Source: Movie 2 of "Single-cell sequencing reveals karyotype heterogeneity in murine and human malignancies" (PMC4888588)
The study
The authors use single-cell whole genome sequencing to measure chromosome copy numbers in individual cells of mouse T-cell lymphomas and human B-cell leukaemias. The mouse tumours arise in T cells with a truncated spindle checkpoint kinase Mps1 combined with loss of p53. Because sequencing is an endpoint measurement, they also film living lymphoma cells.

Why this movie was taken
It belongs to a set following mitosis in a cell line derived from a primary mouse lymphoma (apparently line 1, T302). Cells carry H2B-GFP, which labels chromatin, shown here in greyscale. There is a single panel, taken on a DeltaVision microscope at 100x, one image every 2 min. The printed clock runs from about 7 h 58 min to 11 h 46 min. A red scale bar is at lower left; its label is hard to read. A still from this imaging in the paper is deconvolved and maximally projected; this movie probably is too, but that is not stated.

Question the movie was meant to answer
How do the chromosomes behave if a labelled cell divides, and what nuclei are seen afterwards?

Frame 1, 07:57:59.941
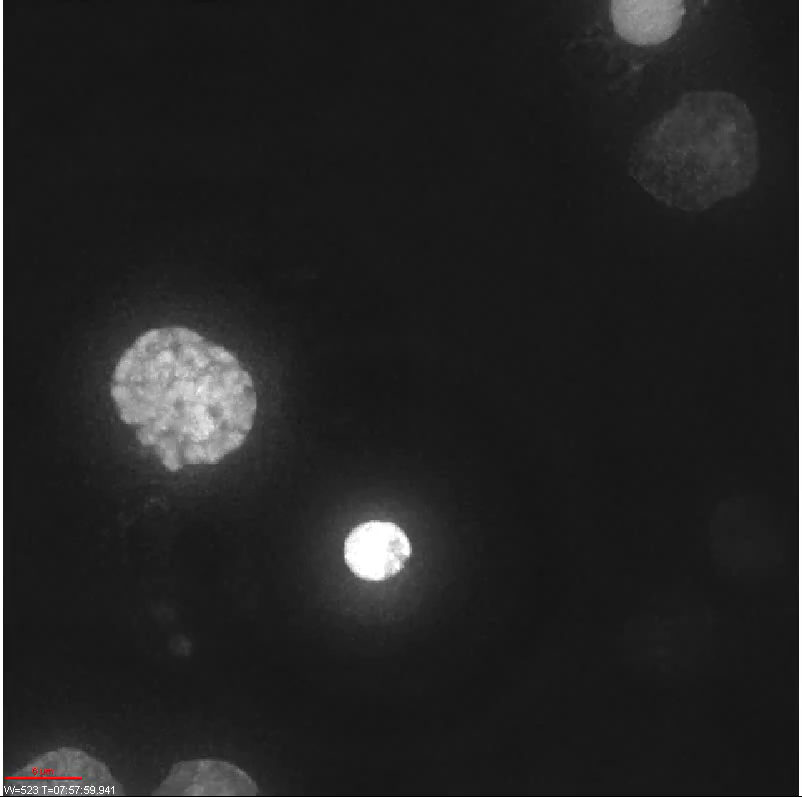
These are mouse T-lymphoma cells whose chromatin carries H2B-GFP, so the reporter shows DNA packing and chromosome position, but not the spindle, membrane or cytoplasm. Normally, chromosomes condense, attach to spindle microtubules at their kinetochores and align. Mps1 recruits checkpoint proteins to unattached kinetochores, which delays anaphase until every chromosome is attached. Truncated Mps1 weakens that delay, so sisters can separate while some chromosomes are unattached or misattached, and loss of p53 lets the resulting aneuploid cells keep cycling. Sequencing sees only the resulting copy numbers; filming asks how the errors arise, as lagging chromosomes, bridges or unequal separation, and whether they leave micronuclei or misshapen nuclei.

No cell is in metaphase or anaphase yet. The large, well-labelled nucleus is still a single rounded mass, but its chromatin lies in coarse, thick clumps with darker gaps between them, so it is probably in late G2 or early prophase, although one frame cannot show whether condensation is under way. A small chromatin lobe projects beside a shallow dent in its edge, probably part of an uneven nuclear surface, and is no evidence of an earlier faulty division. The neighbouring compact nucleus, about half as wide and intensely bright, is probably pyknotic, in a dying cell. The fainter nuclei probably express less H2B-GFP or lie partly outside the imaged depth.

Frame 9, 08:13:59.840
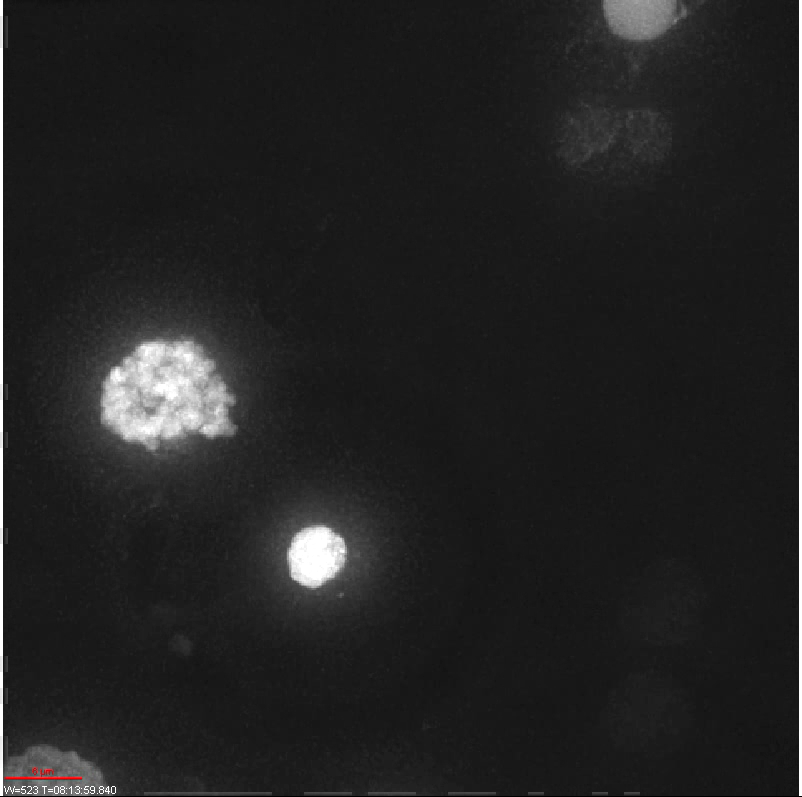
The large lymphoma cell has entered mitosis and is now in prometaphase. Over the first ten minutes its chromatin resolved into thick, separate clumps within a still-rounded nucleus, as expected when condensin compacts chromosomes in prophase. Between about 08:08 and 08:12 the smooth outline gave way to a knobbly, smaller, brighter mass with one side indented. The nuclear envelope probably broke down then, letting spindle microtubules reach the kinetochores; the indentation may mark a spindle pole, though neither envelope nor spindle is labelled. Tighter packing concentrates the H2B-GFP. No metaphase plate has formed, so attachment is probably still under way, the stage when weakened Mps1 signalling matters.

The faint nucleus became two-lobed without condensing, suggesting deformation or rotation rather than anaphase. The compact nucleus shifted but stayed condensed, still consistent with pyknosis.

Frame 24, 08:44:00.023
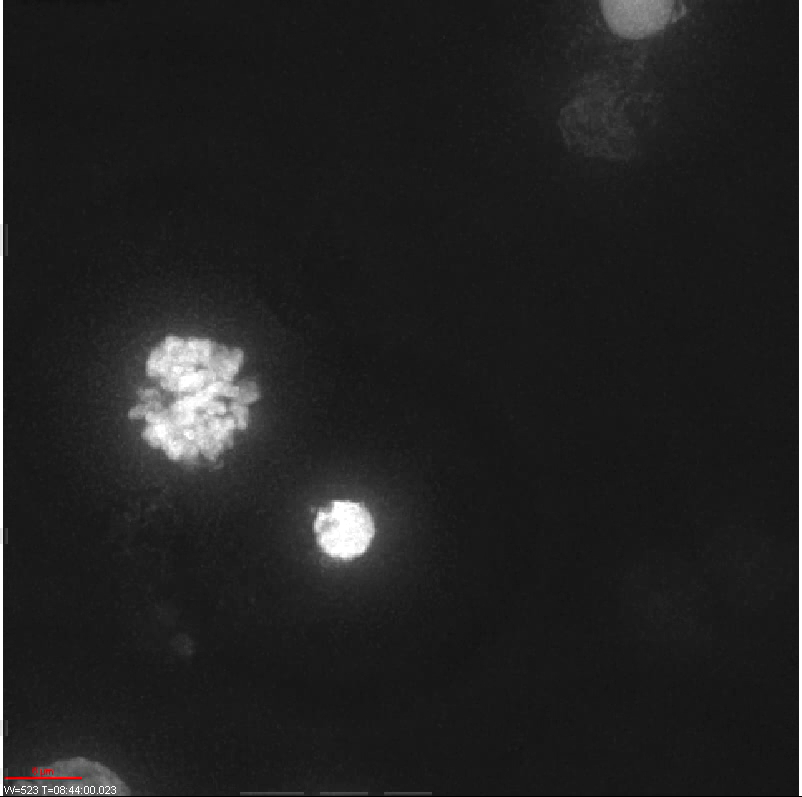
The lymphoma cell has stayed in mitosis for about half an hour after probable envelope breakdown, without forming a clear metaphase plate. Its chromosomes keep changing arrangement: they first loosened into ragged clumps, then gathered into a rounded array with short arms around its edge, as spindle microtubules and motors probably captured and repositioned them. A plate seen from a pole could also look round in a projection, so alignment cannot be excluded.

Now clefts on both sides partly divide the chromatin into two masses, still joined through the middle, with chromosomes projecting beside the cleft. This may be early anaphase with poor separation, or only a tilted, unaligned array; sustained movement apart would decide. In other cells, full Mps1 inhibition usually hastens anaphase, so this delay suggests some checkpoint activity remains, although light stress could contribute.

The faint nucleus became single-lobed again, supporting deformation over anaphase. The compact nucleus gained a notch but remains condensed, consistent with dying.

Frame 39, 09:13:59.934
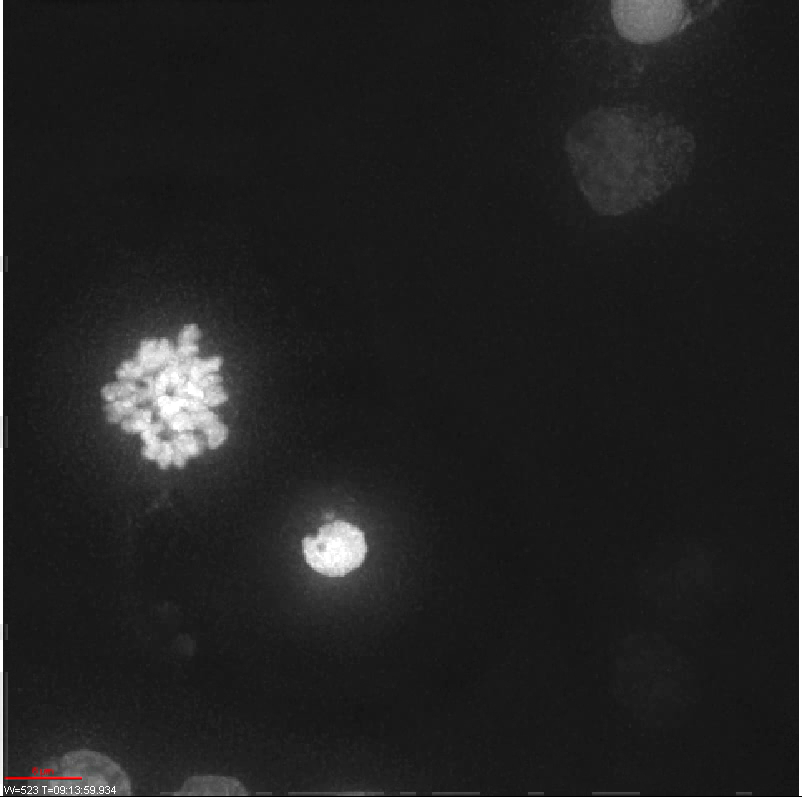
The lymphoma cell is still held in mitosis, about an hour after probable envelope breakdown, and its sister chromatids have not visibly moved apart. The clefts closed within about ten minutes and the chromatin remained one array, so the early-anaphase reading of the last note should be dropped. Since then the chromosomes have kept rearranging, with gaps opening and closing between them and no narrow plate forming. They now stand out as short, stubby rods, some projecting from the edge, probably because condensin keeps shortening them while anaphase is delayed.

Unstable or incorrect attachments would explain the continual reshuffling, and residual checkpoint signalling could be restraining APC/C, the ligase that triggers sister separation. A spindle defect or light stress could also cause the delay, and a tilted plate could hide partial alignment.

The compact nucleus keeps its notch and dense chromatin, still consistent with pyknosis. The faint nucleus changes outline repeatedly without condensing, probably as its cell moves or deforms.

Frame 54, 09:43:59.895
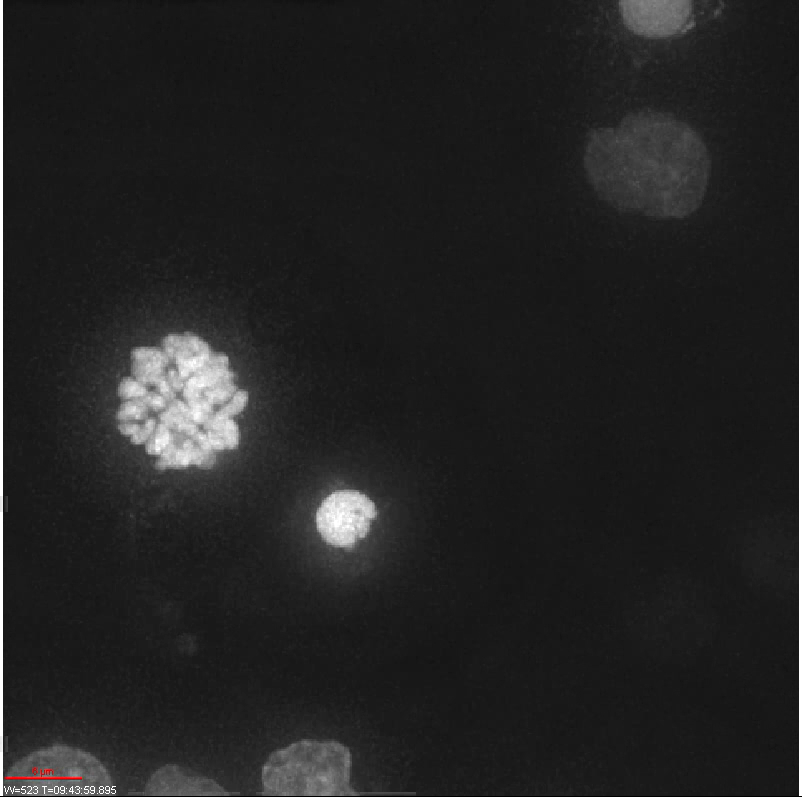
The lymphoma cell remains arrested before anaphase, now about an hour and a half after probable envelope breakdown, longer than most unperturbed mammalian cells take to reach anaphase. Its chromosomes have drawn into a more even, rounded array, with the projecting one back near the edge, and many short, thick rods now point outward around a clefted centre. Chromosomes on a plate seen from a pole could form such a rosette, as could chromosomes arranged around a single pole if the spindle has failed to become bipolar; without labelled tubulin these cannot be separated. Gaps still open and close without lasting separation, so sister cohesion probably persists and APC/C probably remains restrained, by residual checkpoint activity despite truncated Mps1.

The compact nucleus's notch changes position, probably as the nucleus rolls, and a small chromatin speck sometimes lies beside it; it still looks pyknotic. The faint nucleus keeps deforming without condensing.

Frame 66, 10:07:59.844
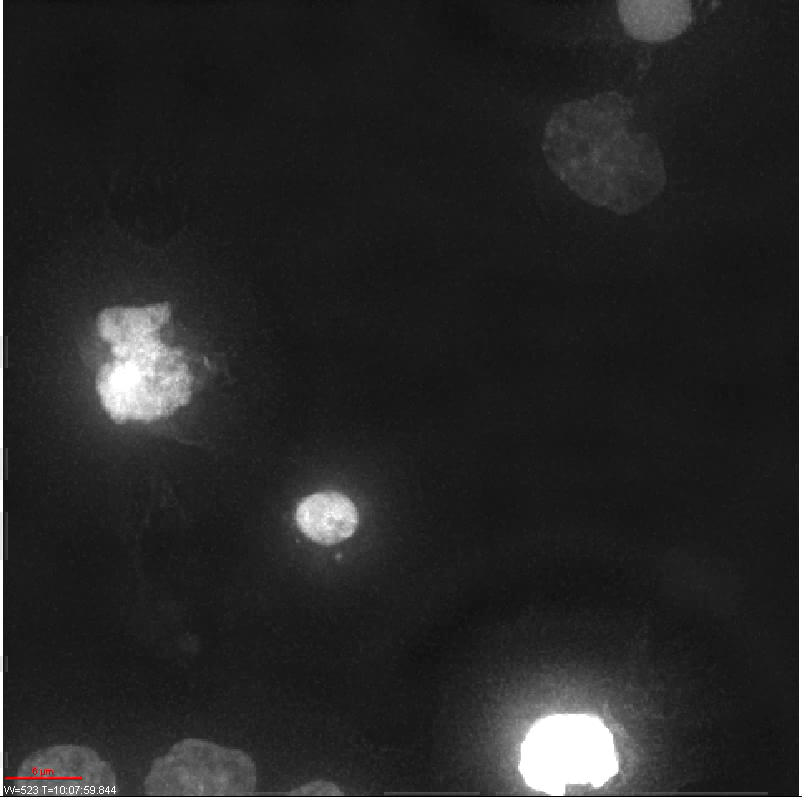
The lymphoma cell appears to be leaving mitosis nearly two hours after probable envelope breakdown, without cleanly separating its chromosomes. Until about 09:52 its chromosomes formed a radial rosette; by 09:56 the array had become a thick bar with a few chromosomes protruding. This suggests that a rough plate seen end-on turned edge-on, which weakens the single-pole reading. From 09:58 to 10:04 the bar packed down into a bent, V-shaped mass covering about a third less area than the rosette. A spindle with more than two poles could bend a plate like this, although tilt is also possible.

From 10:02 faint ring-shaped outlines stand around the chromatin. They are probably membrane blebs, which can accompany both mitotic exit and apoptosis. At 10:08 two unequal lobes are joined by a neck, with individual rods no longer resolved. This is probably CDK1 activity falling and chromosomes coalescing, after either failed anaphase or slippage out of mitosis. A cleavage furrow might be squeezing unseparated chromatin at the neck, but early cell death is also possible. Later decondensation or fragmentation would help decide.

The compact nucleus lost its notch but stays dense, with specks nearby, consistent with dying. A new, intensely bright cell has moved in; its saturated signal hides its chromatin state.

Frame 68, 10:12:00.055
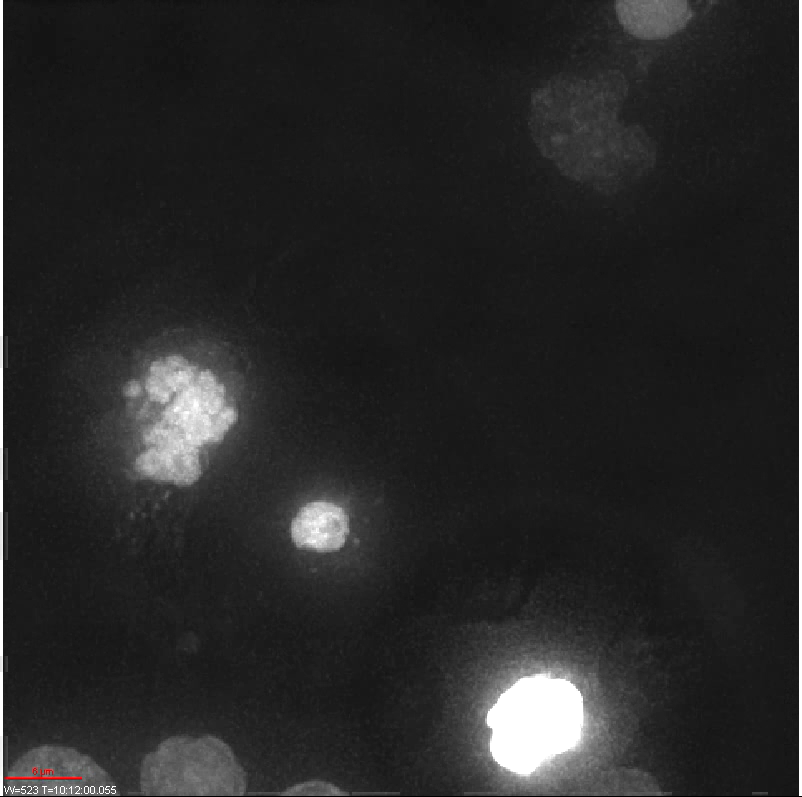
The lymphoma cell has not divided in two: the lobes joined by a neck did not pull apart, and its chromatin rearranged again. The neck neither tightened nor broke, which weakens the suggestion of a furrow squeezing it. By 10:10 the chromatin had three connected lobes, one of them dimmer and knobbly. Pulling by a multipolar spindle could give this, and it fits the V-shaped array seen minutes earlier; tilt or rotation of one irregular mass could look similar.

By 10:12 the whole mass had shifted toward the compact nucleus and become a curved cluster of rounded knobs, with one small chromatin body apart from it. That body may be an unincorporated chromosome or fragment, a possible micronucleus precursor. The knobs would fit chromosomes coalescing unevenly during mitotic exit, but continued prometaphase or early apoptotic fragmentation remains possible; lasting decondensation would favour exit.

The faint nucleus is more deeply indented without condensing, so it is probably still deforming. The compact nucleus remains dense.

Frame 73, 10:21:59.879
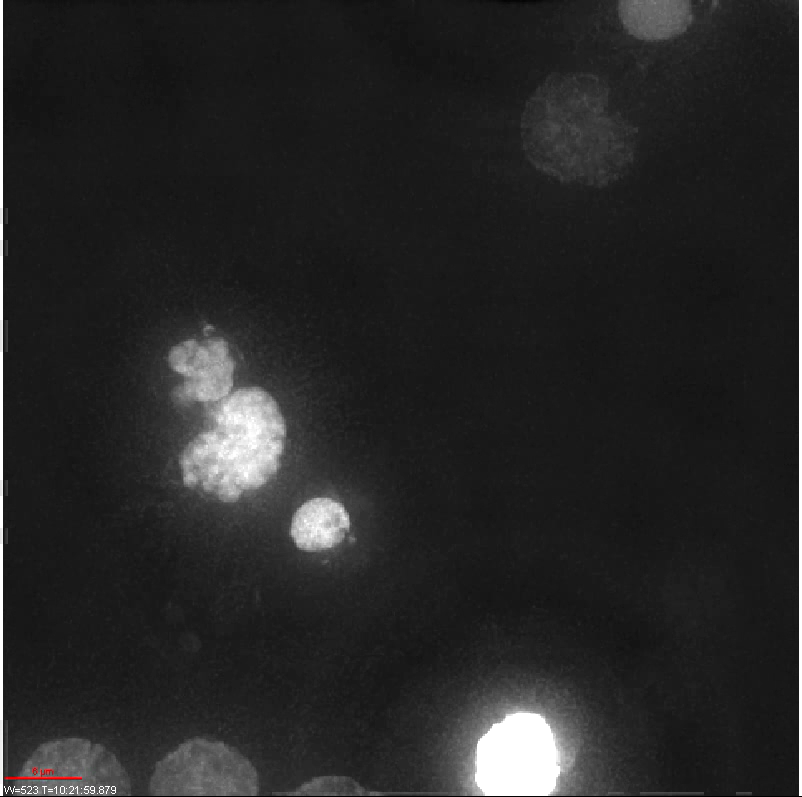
The lymphoma cell is probably leaving mitosis with its chromatin unequally partitioned and no evidence yet of two daughter cells. From 10:14 to 10:18 its chromosomes merged into three broad, smoother-edged lobes joined at the centre. The lobes persisted while the mass turned, so they are real structure, which strengthens the case for a multipolar or otherwise disorganised segregation. The mass then looked like a thick bar, probably seen from another side, and by 10:22 it was a large, curved, grainy body touching a smaller, dimmer, knobbly one. Loss of resolvable rods and smoothing of the outline fit nuclear reformation and make continued prometaphase less likely. A thin bridge could still join the two bodies.

Faint rounded outlines beside the chromatin at 10:14 and 10:16 may be membrane blebs, which occur in both mitotic exit and apoptosis, so death is not excluded. The separate small body cannot be followed reliably, so its fate as a micronucleus remains open.

The compact nucleus stays dense, and the faint nucleus has become rounder again.

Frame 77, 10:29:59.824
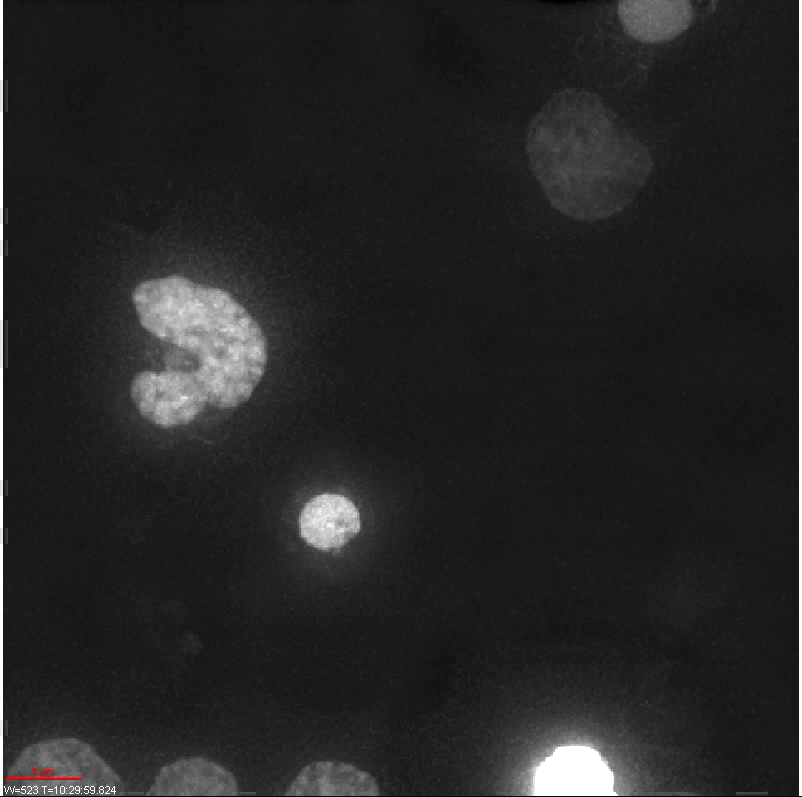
The lymphoma cell now looks to be completing mitotic exit, its chromatin decondensing into a large, curved nucleus and a smaller body nestled against it. The smaller body did not move away: at 10:24 it lay in the hollow of the larger one with a narrow dark border between them, so they were separate chromatin masses over at least part of their contact, and until 10:28 it lay over its partner. At 10:30 they form a broad, dimmer crescent with a rounded lobe at one end, probably the former smaller body. The smooth outline and fine, mottled texture fit chromosome unpacking within re-forming envelopes, and weaken the case for apoptotic condensation.

The bodies' return to close contact suggests that they share one cytoplasm, through absent or failed cytokinesis. If so, the cell would keep its replicated chromosomes and become roughly doubled in ploidy. A faint outline around the hollow side of the mass at 10:28 could be the surface of such a cell, or a bleb. Two daughters in contact remain possible because the membrane is unlabelled, and a narrow connection between the bodies cannot be excluded.

The compact nucleus stays small and dense; the faint nucleus has largely lost its indentation.

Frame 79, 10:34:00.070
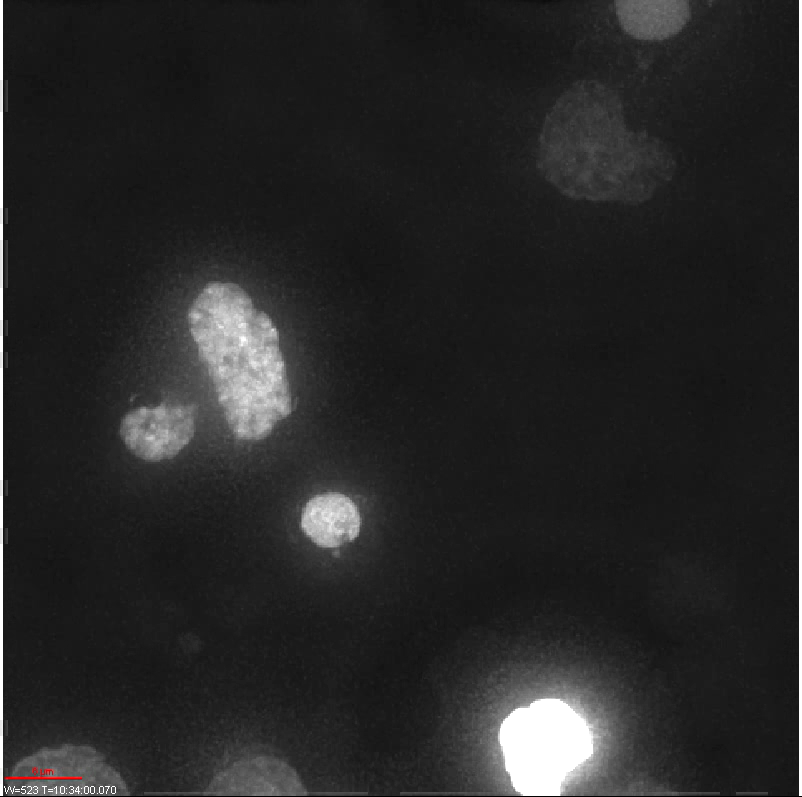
The lymphoma cell has produced two separate nuclei of very unequal size. By 10:32 the smaller chromatin body had come away from the crescent, and at 10:34 a clear gap remains, with the larger nucleus now elongated and covering roughly three times the projected area of its dimmer partner and carrying about four times its total H2B-GFP signal. Both have the mottled texture of decondensing chromatin, consistent with envelopes re-forming around very different chromosome numbers, though projected area and brightness are only rough guides to DNA content.

The earlier three lobes suggest a multipolar segregation in which two sets ended up in the larger nucleus, but this is a guess. The smaller nucleus tapers toward the larger one, perhaps from a stretched bridge, although no thread crosses the gap. A faint chromatin speck beside it may be a micronucleus or debris. The separation makes two unequal daughters more plausible, but a binucleate cell remains possible without a membrane marker.

The faint nucleus is indented again; the compact nucleus stays dense.

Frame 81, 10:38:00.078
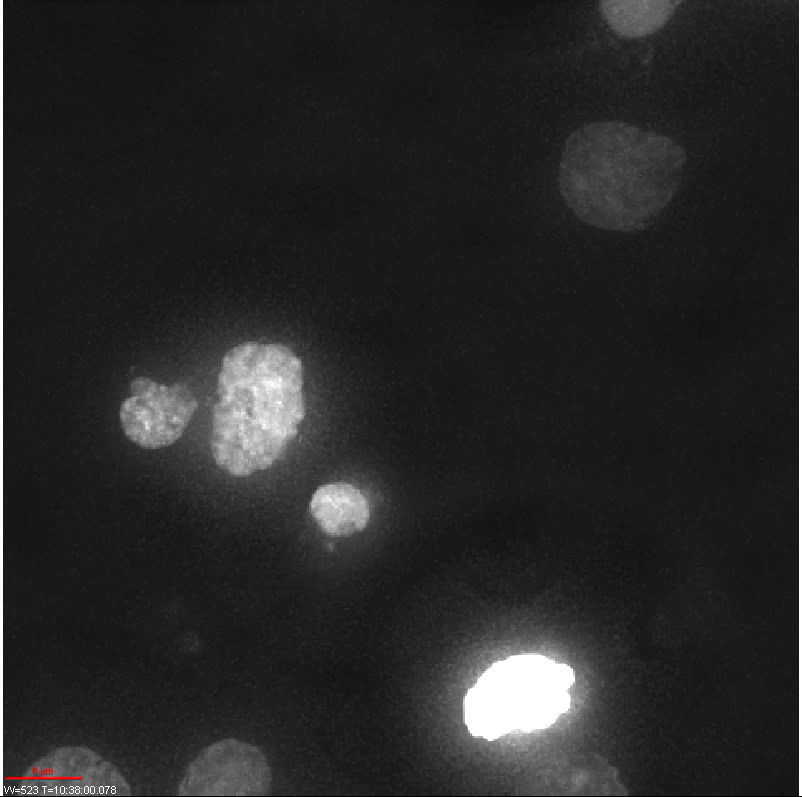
The two unequal nuclei have stayed separate for another four minutes, so the partition looks stable rather than a passing effect of viewing angle, although the gap between them has narrowed as they turned. The larger nucleus became shorter and broader with a scalloped edge, probably by turning or relaxing as its envelope re-forms around decondensing chromosomes. A darker patch near its middle at 10:38 could be a reassembling nucleolus or merely a chromatin-poor fold.

The smaller nucleus is lobed: a cleft opened in it by 10:36, and at 10:38 a rounded bud flanks the cleft while its tapered tip still points at the larger nucleus. Such lobes can arise when scattered chromosomes are enclosed unevenly, and the bud is not clearly a separate micronucleus. No bridge is visible, and whether the nuclei share one cytoplasm remains unresolved.

The compact nucleus now shows fine mottling and about the brightness of the larger nucleus, because its H2B-GFP has faded by roughly a third or more since the start. It may simply be a small nucleus with little DNA, but a slowly degrading dead cell fits as well, so pyknosis is neither supported nor excluded. The faint nucleus has rounded up again, consistent with reversible deformation.

